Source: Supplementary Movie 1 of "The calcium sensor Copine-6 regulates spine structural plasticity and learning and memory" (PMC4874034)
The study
The authors examine what Copine-6, a brain protein with two C2 domains (a domain type known to bind phospholipids in a calcium-dependent manner), does in hippocampal neurons, using cultured neurons, knockout mice and cell lines.

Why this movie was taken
To follow Copine-6 in living neurons while calcium transients are triggered by NMDA. Cultured hippocampal neurons (14 days in vitro; rat or mouse, not specified for this movie) express Copine-6-GFP (green) and tdRFP (red), a cytosolic marker of cell volume and shape; overlap looks yellow to orange. NMDA (10 µM, magnesium-free solution) was applied immediately before the movie starts, so there is no pre-stimulation period. Single merged panel, Zeiss Axiovert microscope, stated 30 s per frame; the printed clock runs from 0 to 840 s. Some frames are repeats. Scale bar 10 µm.

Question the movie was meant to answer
Does the distribution of Copine-6-GFP, compared with tdRFP, change after NMDA is added, and if so where and when?

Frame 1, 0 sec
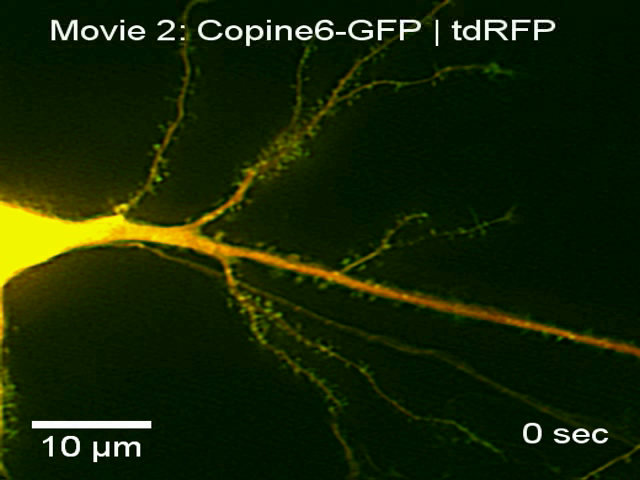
This is a hippocampal neuron, probably pyramidal, whose thick primary dendrite leaves the cell body and divides into thinner branches studded with spines, the small protrusions that receive most excitatory synapses. A smooth, thin process running among them may be an axon. At these synapses, NMDA receptors admit calcium when they bind glutamate and depolarization expels magnesium from the pore. Bath NMDA in magnesium-free solution bypasses that requirement, so receptors across the dendritic tree can open together. Calcium itself is not imaged here. Copine-6 is the candidate responder: calcium binding to its C2 domains could drive it from cytosol onto phospholipid membranes, whereas tdRFP should simply fill the available volume.

At the first time point, Copine-6 is present throughout the dendrites, but its balance with tdRFP already differs by compartment. tdRFP dominates the core of the thick dendrite, while spines and fine branch tips are relatively richer in Copine-6. Some Copine-6 may therefore already be on membrane, since thin structures have more surface per volume; spine-specific binding is another possibility. NMDA has just been added, so this is not a true resting baseline, and an early response cannot be excluded. The soma is saturated, which hides any membrane-versus-cytosol difference there.

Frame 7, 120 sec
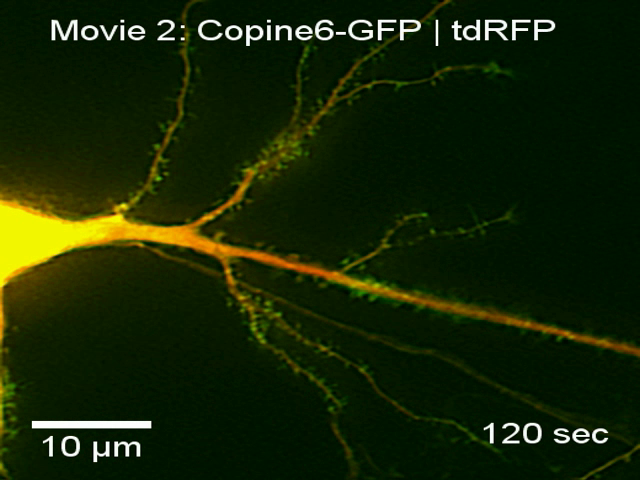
Copine-6 begins to redistribute along the primary dendrite, and the change arrives from farther out and travels toward the soma. By 30 s the stretch roughly 9–12 µm beyond the small side branch has gained a little Copine-6; by 60 s the gain reaches 5–7 µm beyond it, and by 120 s the shaft, margins and spines 2–4 µm beyond it hold about 60% more. tdRFP intensity barely changes there, so simple volume gain is unlikely. The response is weak where it starts and much stronger near the side branch.

Probably calcium is crossing a threshold in one stretch after another, and C2 domains are capturing soluble Copine-6 on the plasma membrane. The membrane would then act as a sink: just on the somatic side of the side branch the shaft loses 20–30% of its Copine-6, while its tdRFP falls by less than 10%. Bath NMDA reaches every branch, so the order suggests that outer dendrite loses control of calcium first, perhaps through local differences in receptor density or excitability. One thin outer twig of the forked upper dendrite gains slightly; the other dendrites and the smooth, thin process remain largely unchanged.

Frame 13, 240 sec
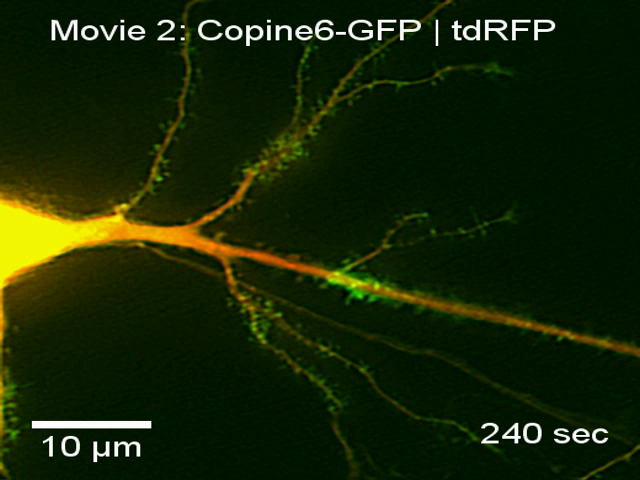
Copine-6 keeps accumulating in the primary dendrite beside the side branch, so the response is strengthening there while its soma-ward edge has nearly stalled. Between 120 and 180 s the enriched zone takes in the base of the side branch, a step of 2–3 µm, and it then intensifies through 240 s, most strongly in the spines and along the margin, to more than twice the starting level. tdRFP shows no matching accumulation and its shaft outline broadens only by about a tenth, which argues for binding rather than swelling.

C2 domains typically bind and release membrane within seconds, and a protein this size should diffuse a few micrometres in a similar time. Growth over two minutes therefore probably reflects calcium that stays high or recurs locally, with incoming soluble Copine-6 being captured. The shaft and trunk toward the soma supply some of it: their Copine-6 is now 20–40% below its starting level, with far less loss of tdRFP. The sharp boundary between the two zones suggests that buffering and extrusion confine the calcium. The response is not limited to this site, because the outer part of the lower dendrite and the thin outer twig of the forked dendrite gain Copine-6 modestly too. Their gains make one local injury a less likely cause.

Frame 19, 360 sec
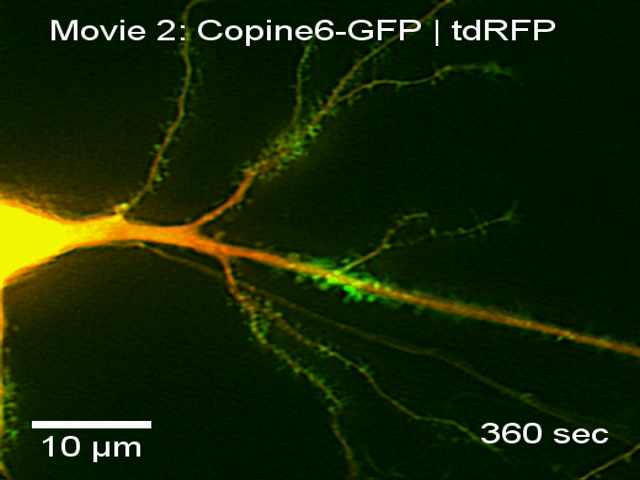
Copine-6 recruitment is now advancing along the primary dendrite toward the soma, and it probes ahead before it settles. At 270 s, and again at 330 s, shaft and margins roughly 3–8 µm on the somatic side of the side branch briefly gain about a quarter more Copine-6, then give part or all of it back within 30 s, while tdRFP does not flicker. Between these bursts the lasting front creeps past the side-branch base by about 300 s, and by 360 s it covers roughly 4 µm of shaft that tdRFP had dominated. The sites recruited first stay strongly enriched.

Copine-6 can therefore leave the membrane within half a minute, so persistence at the older sites probably reflects calcium that stays high or keeps recurring. The bursts look like transient calcium elevations ahead of a sustained one, although calcium is not imaged. An advance of a few micrometres in two minutes is far slower than protein diffusion or a regenerative calcium wave. Probably successive stretches are losing control of calcium as pumps and buffers are overwhelmed.

Other dendrites now respond as well, from the outside in: the densely spiny part of the forked dendrite, the outer upper dendrite and the outer lower dendrite gain roughly 20–70% over their starting levels, while their bases next to the trunk lose Copine-6.

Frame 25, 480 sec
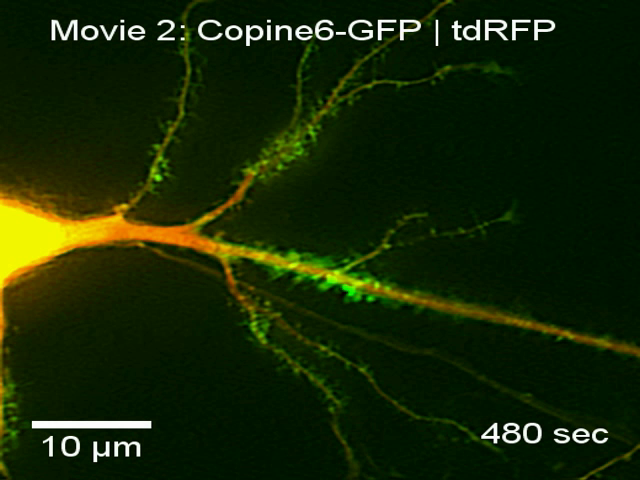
Copine-6 recruitment continues toward the soma along the primary dendrite, and the same inward progression is now plain on its neighbours. The enriched zone advances about 5 µm, mostly after 390 s, reaching the branch point of the lower dendrite by 480 s, while earlier sites keep their Copine-6. On the thin upper dendrite nearest the soma, the outer stretch has already gained, and a cluster of spines 4–6 µm from the trunk follows at 420–480 s. The forked dendrite responds in the same order, with its very base starting to gain at 480 s. The trunk joining these branches has meanwhile lost about a third of its Copine-6.

This pattern does not fit gradual filling by soluble protein from the soma, since capture should then begin at the near end and extend outward. It fits a calcium boundary that moves inward on each dendrite, with each stretch probably crossing threshold in turn. Thin outer dendrite has more membrane per volume for influx and less capacity to buffer it, which could explain the order. Several branches responding under the same NMDA makes one local injury a poor explanation. The tdRFP outline shows no beading, the usual sign of excitotoxic dendrite damage, but it broadens slightly where the front has passed, so mild swelling is possible.

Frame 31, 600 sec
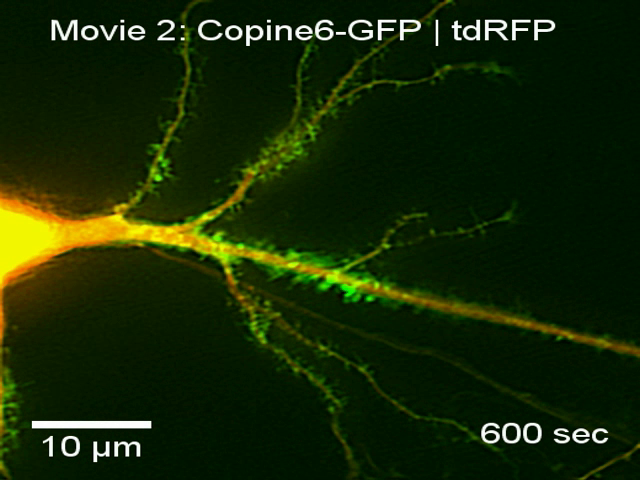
Copine-6 recruitment now moves into the trunk near the soma, again with a false start. At 510 s the trunk at and just beyond the upper fork gains up to about 40% more Copine-6, with a patchy texture, and by 540 s most of this has gone while tdRFP stays level. Release within 30 s suggests a brief calcium elevation followed by unbinding. The lasting front passes the lower branch point by 540 s, outlining the shaft and neighbouring spines, passes the upper fork by about 570 s, and by 600 s has taken several more micrometres of trunk as well as the base of the forked dendrite.

At the fork, the rim-like enrichment fits membrane capture, probably as calcium rises in turn in this thicker segment, which has less membrane per volume for influx. Nearer the soma, Copine-6 at the mouth of the cell body keeps falling and is lowest at 600 s, so the soma appears to be giving up soluble protein to the dendrites.

The original site and the upper-dendrite spines stay enriched. The distal primary dendrite has risen slightly but remains tdRFP-dominated, so the spread is still strongly soma-directed. The tdRFP outline shows no beading, though the recruited shaft is modestly broader than at the start.

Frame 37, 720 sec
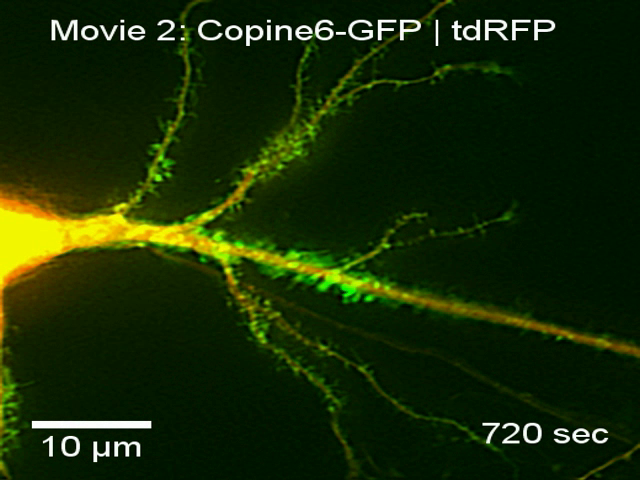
Copine-6 recruitment crosses the last stretch of trunk and reaches the edge of the soma by 630 s. It covers those 3–4 µm within one 30 s interval, faster than the early advance, and the trunk then shows a thin Copine-6 margin and uneven patches around tdRFP-rich areas. The margin favours capture on plasma membrane; the patches may be membrane above and below the shaft, or internal membranes. Calcium probably crossed threshold here too. At the mouth of the soma, where the signal is not fully saturated, Copine-6 stops falling and begins to recover, so this edge of the cell body changes as the front arrives. The saturated interior still cannot be read.

Once the front has reached the soma, Copine-6 rises throughout the dendritic tree: the side dendrites together gain about a fifth between 600 and 720 s, compared with about a tenth for tdRFP, and spines recruited earlier brighten again. A release of more Copine-6 from the soma could feed this, with binding sites along the dendrites still unfilled; a small focus shift could account for part of it.

Earlier sites, including the upper-dendrite spines, stay enriched, so calcium probably remains high or keeps recurring. The distal primary dendrite also gains but remains tdRFP-dominated. No beading appears.

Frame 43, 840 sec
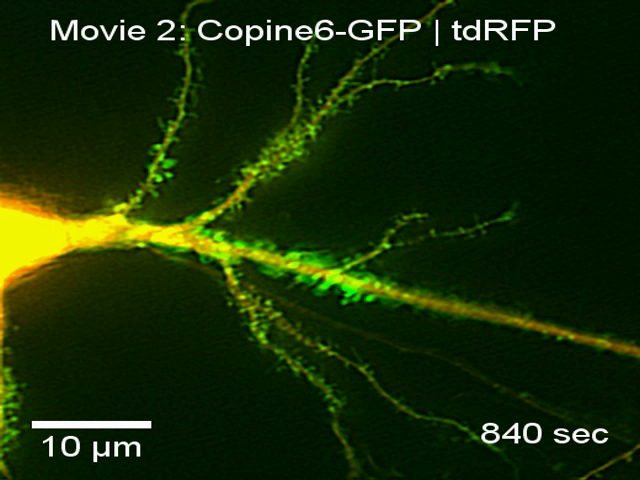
Copine-6 keeps the same pattern to the end of the recording while its amount in the dendrites continues to rise. The spines and margins recruited earlier, including the upper-dendrite cluster, show no clear release; instead the side dendrites together gain roughly another 15% from 720 to 840 s, compared with about 3% for tdRFP. The trunk becomes more evenly rich in Copine-6. The primary dendrite beyond the original site also shifts from tdRFP-dominated toward a more balanced mixture, without the bright spines and margins of the strongly recruited zone.

Since tdRFP does not fall over this interval, its bleaching cannot explain the shift. It could be weak membrane capture as calcium stays raised, or soluble Copine-6 spreading out from the soma, where the signal at the mouth has nearly returned to its starting level. The smooth, thin process, possibly an axon, shows no recruitment and has faded in both markers since the start.

With NMDA probably still present, calcium may stay high or recur, holding Copine-6 on membrane; without washout or a calcium signal, reversal of this sustained phase is untested. The tdRFP outline remains unbeaded but the primary shaft is now about 20–50% broader than at the start. This could be mild swelling or slight defocus, and is too little to explain the two- to fourfold local gain in Copine-6.

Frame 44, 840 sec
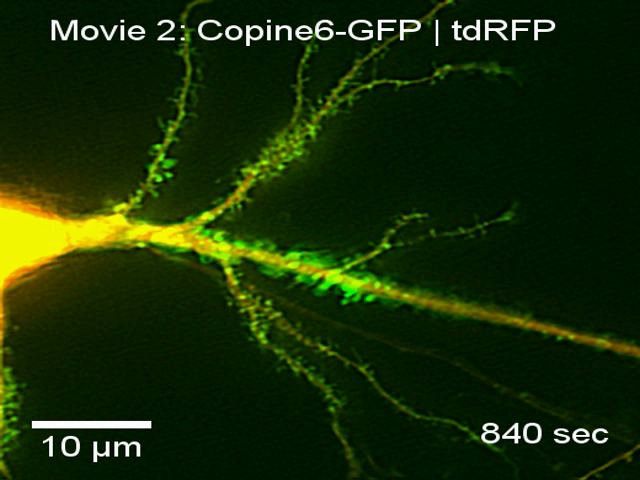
The neuron shows no further change here: the clock still reads 840 s and the dendrites, spines and Copine-6 pattern are the same, so this is a repeat of the final time point. It therefore says nothing new about whether Copine-6 stays on the membrane or later lets go.

The end state does call for one caution. In the recruited stretch of primary dendrite, and in the spine cluster of the upper dendrite, Copine-6 outlines broad, rounded protrusions, unlike the thin spines on neighbouring branches, and tdRFP is faint in them. The spines there may be enlarged, or membrane-bound Copine-6 may simply make their full outline bright enough to see. Across the movie, Copine-6 left its initial balance with tdRFP first in outer dendrite, then progressively toward the soma on several branches, and finally rose across the tree, as expected if calcium drives membrane capture, though calcium itself was not measured.

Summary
NMDA in magnesium-free solution should open NMDA receptors across the dendrites and admit calcium, which probably binds Copine-6's C2 domains and moves the protein from cytosol to phospholipid membrane; Copine C2 domains bind calcium in the low micromolar range (PMC10968396). At 0 s Copine-6 already runs through shafts and spines, and thin structures are relatively rich in it. A weak gain appears at 30 s about 9–12 µm beyond a small side branch of the primary dendrite and moves inward, becoming strong just beyond that branch by 120 s. It nearly stalls there to 240 s, passes the side branch by about 300 s, reaches the lower branch point by 480 s and crosses the trunk to the soma by 630 s. The forked, upper and lower dendrites also respond from outside in, including an upper-dendrite spine cluster at 420–480 s. Brief bursts ahead of the front at 270, 330 and 510 s are largely released within 30 s. After 630 s Copine-6 rises across the whole tree. The slow, stepwise spread suggests successive segments crossing a calcium threshold. tdRFP shows no beading, but its primary-shaft outline broadens modestly.

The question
Yes: Copine-6 changes its distribution relative to tdRFP after NMDA. It accumulates in spines and along shaft margins, strongly in one primary-dendrite stretch at 120 s and 240 s, then progressively toward the soma and in other branches (480 s), then in the trunk (by 630 s), and persists at 840 s. In the companion movie, a neuron with GFP alone given NMDA keeps its GFP-to-tdRFP balance steady, nearly everywhere within about 8%, for 20 minutes, so the shift is not a general behaviour of GFP. The movie answers where and when fairly clearly, but only partly overall. It shows one Copine-6 neuron, without a pre-NMDA baseline, vehicle control, calcium signal or washout, so NMDA and calcium dependence remain unproven. The bursts show that brief recruitment reverses; reversal of the sustained phase is untested. Membrane binding is inferred from the rim-like pattern, and saturation hides the somatic interior.

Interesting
Copine-6 recruitment moves from outer dendrite toward the soma on several branches despite bath NMDA, at a few micrometres per minute, with short-lived bursts ahead of the front. This could reflect a slowly moving failure of calcium control preceded by transient elevations. The pattern is clear but the cause uncertain; image calcium alongside Copine-6 in many neurons, and block NMDA receptors or internal calcium release after onset.

The trunk and proximal shaft lose roughly a third of their Copine-6 before their own recruitment, with much less tdRFP loss where tdRFP can be read, and the soma mouth falls until 600 s. Later recovery above the starting level in the trunk makes GFP bleaching an unlikely cause; membrane elsewhere is probably drawing down soluble Copine-6. Then the tree-wide rise after 630 s needs a source, probably the soma, though a small focus change may contribute. Track photoactivated somatic Copine-6 at unsaturated exposure.

Protrusions in the recruited stretch and upper-dendrite cluster look broad and rounded by 720–840 s, and the primary shaft's tdRFP outline is about 20–50% wider. Spines and shaft may be swelling mildly, or Copine-6 may only be revealing spine outlines and focus may have slipped. Confidence in enlargement is low; use an independent membrane marker and super-resolution imaging, with a calcium-binding Copine-6 mutant to test whether recruitment is needed.

